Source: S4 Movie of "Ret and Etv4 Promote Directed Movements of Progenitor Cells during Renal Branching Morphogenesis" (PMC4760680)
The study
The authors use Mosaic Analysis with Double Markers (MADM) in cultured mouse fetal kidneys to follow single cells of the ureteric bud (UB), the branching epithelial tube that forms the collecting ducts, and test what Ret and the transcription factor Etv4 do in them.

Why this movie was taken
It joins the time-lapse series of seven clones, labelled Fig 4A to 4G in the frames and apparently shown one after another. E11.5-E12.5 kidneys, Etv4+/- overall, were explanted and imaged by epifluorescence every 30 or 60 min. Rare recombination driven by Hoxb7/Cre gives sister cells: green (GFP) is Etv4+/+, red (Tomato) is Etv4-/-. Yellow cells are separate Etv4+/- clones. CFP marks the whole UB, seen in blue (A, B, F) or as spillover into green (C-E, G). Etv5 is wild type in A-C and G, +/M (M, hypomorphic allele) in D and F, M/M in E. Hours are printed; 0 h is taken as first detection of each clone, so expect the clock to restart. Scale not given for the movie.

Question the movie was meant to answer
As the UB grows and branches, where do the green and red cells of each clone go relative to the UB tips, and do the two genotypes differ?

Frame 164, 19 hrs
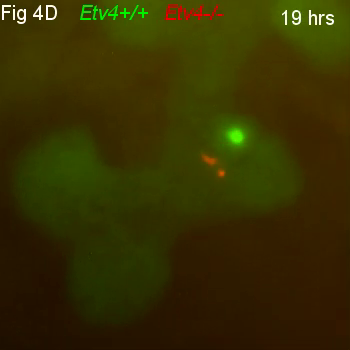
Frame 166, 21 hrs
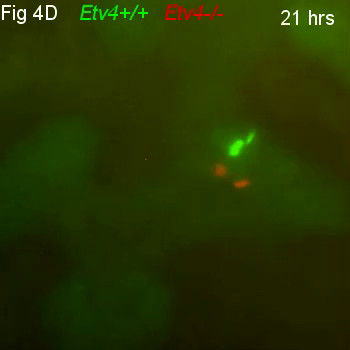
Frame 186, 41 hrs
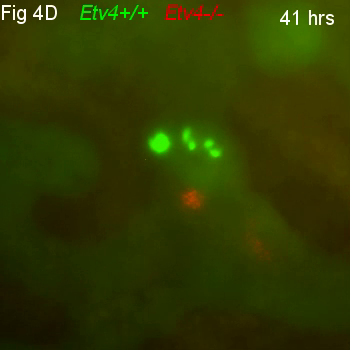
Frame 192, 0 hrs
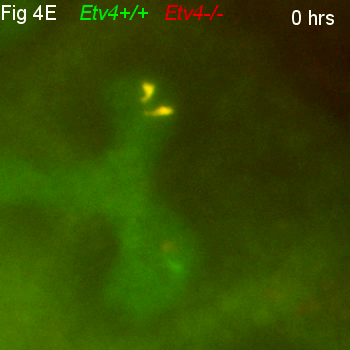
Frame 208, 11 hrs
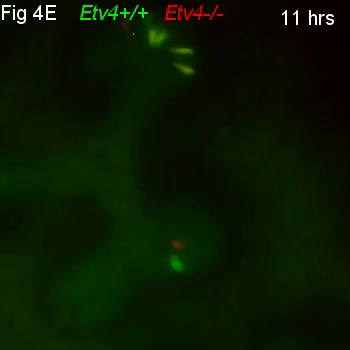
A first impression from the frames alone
New tips grow out where Etv4+/+ cells already sit on a flank. Seen: in D the GFP cells lie on the branch's stalk-side flank at 19-21 h and a dome later bulges around them. In E a daughter tip grows out from the margin held by the GFP cell. In G the GFP-bearing side margin becomes a separate arm by about 29-33 h. Established: Ret signalling promotes tip formation. Inference: a few Etv4+/+ cells in an Etv4+/- epithelium may do more than win an existing tip and may help seed one, by being more motile or by recruiting neighbours. Counter-evidence: in G another side tip formed earlier around the Tomato cells, and in F a side tip formed beside the mutant, so new tips do not require Etv4+/+ cells.

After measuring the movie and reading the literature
Wild-type cells sit in some new tips
In seven filmed kidney-tube clones, cells with normal Etv4 were at the end of 7 of 19 new branch tips that I could follow, while 12 formed without such a cell at the end, so these cells are not needed for a tip to form, and whether they bias where it forms is untested.

What is missing comes first. To show that a few Etv4+/+ cells help start a ureteric bud tip, one would compare matched flank sites with green, mutant, double-labelled or no labelled cells, or ablate the green cells. Neither can be done with seven selected clones. The cause of tip placement is therefore untested.

The coincidence is real: in 3 of 3 flagged clones (D, E, G) green cells lie on a margin that ends as a tip, and the authors outline these tips. In E and G (2 of 3) that tip came from the splitting of an existing tip or bud. In E the green cell already sat in a rounded tip at 11 h, which split at about 33-41 h. In G a side bud formed with mutant cells at its apex and green cells on its flank, then split into a green arm and a mutant arm. D is unresolved. A dome is visible by about 12-16 h, earlier than stated, but I could not confirm my first impression that the lobe swelled before that: its right margin does not pass the trunk edge until frame 157.

Over all seven clones I counted 19 new tips by eye: 7 with green cells at the apex, 2 with mutant cells, 1 with a double-labelled cell and 9 with none. So 12 of 19 formed without a green cell at the apex. Of three side tips leaving a stalk, none had green at the apex. Clones A and F, whose epithelium is seen in a separate channel, show this most cleanly: in F the side tip takes the mutant and leaves the green sister at the junction. In this sample green cells are not required.

Several results go the other way. In G, and at a small lobe of A, green cells are at the margin before the outgrowth. Green-led tips outnumber mutant-led ones 7 to 2. But five of the seven clones were shown because wild-type cells lead, so that ratio cannot be read as a rate. In D, E and G the bright green cells also share a channel with the epithelium, blurring the onset of bulging. In the Ret movie wild-type cells lie in new tips in 3 of 6 clones, while 2E does the reverse.

The paper already reports that wild-type cells stay at or move to new tips (51% against 23.6% of 157 clones), and its S4 Fig and Fig 7B describe movement towards sites of tip formation. It does not claim that they choose the site. Ordinary branching with retention or movement of wild-type cells is the best account, about 75%; a weak placement bias, about 10%, is not excluded.

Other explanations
1. Wild-type cells bias or seed the site of a tip. For: G frames 335-345, A frames 27-32, 7 GFP-led against 2 Tomato-led tips. Against: a strict requirement is excluded by 12 of 19 tips; the mutant arm of G also grows; A's larger lobe has no GFP at its apex. A weak bias is not excluded. About 0.1.
2. Choice of examples: A-E are shown as wild-type-lead clones, so GFP in final tips is built in. This adds to any mechanism and weakens the ratio above.
3. Halo or projection makes a GFP-bearing margin look like a dome, as CFP is read in the green channel in C-E and G. For: near-saturation. Against: the authors outline these tips and G's arm is separated by a cleft. Affects timing mainly. About 0.1 as the whole account, chiefly for D.
4. Dividing GFP cells crowd the margin outwards. Against: in G the Tomato group also grows (mask 250 to 975 px) as does GFP (196 to 601 px). Not tested directly. About 0.05.

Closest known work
PMC4760680 (opened), nearest: the same clones and positions, and wild-type cells staying at or moving to sites of new tips. It does not ask whether they choose the site. Left as new here: only the small tally that 12 of 19 tips formed without GFP at the apex. Its Introduction cites nephric duct chimeras (refs 27, 28; originals not opened) in which Ret-high cells move to the bud site and form the primary tip. PMC4974664 (passages opened): YAP-overexpressing cells are excluded from tips and lose RET signalling in mosaics; related competition, other gene, no live test of seeding. PMC12710801 and PMC12699178 (search openings only): cell rearrangement and cell shape in branching.

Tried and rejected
Early swelling of D at 5-8 h: judged by eye first, not upheld by the margin measurement, withdrawn. Automatic outline in late D collapses onto the GFP halo, and in E fails after about frame 237, so no protrusion rates are claimed. Absolute centroid movement rejected: the field drifts and D is re-framed near frames 164-166. Late E centroids rejected: neighbouring clones enter the box; frames 256-260 are a held image. A test of tip birth by genotype was not run: seven selected clones, no matched sites, one unblinded reader.

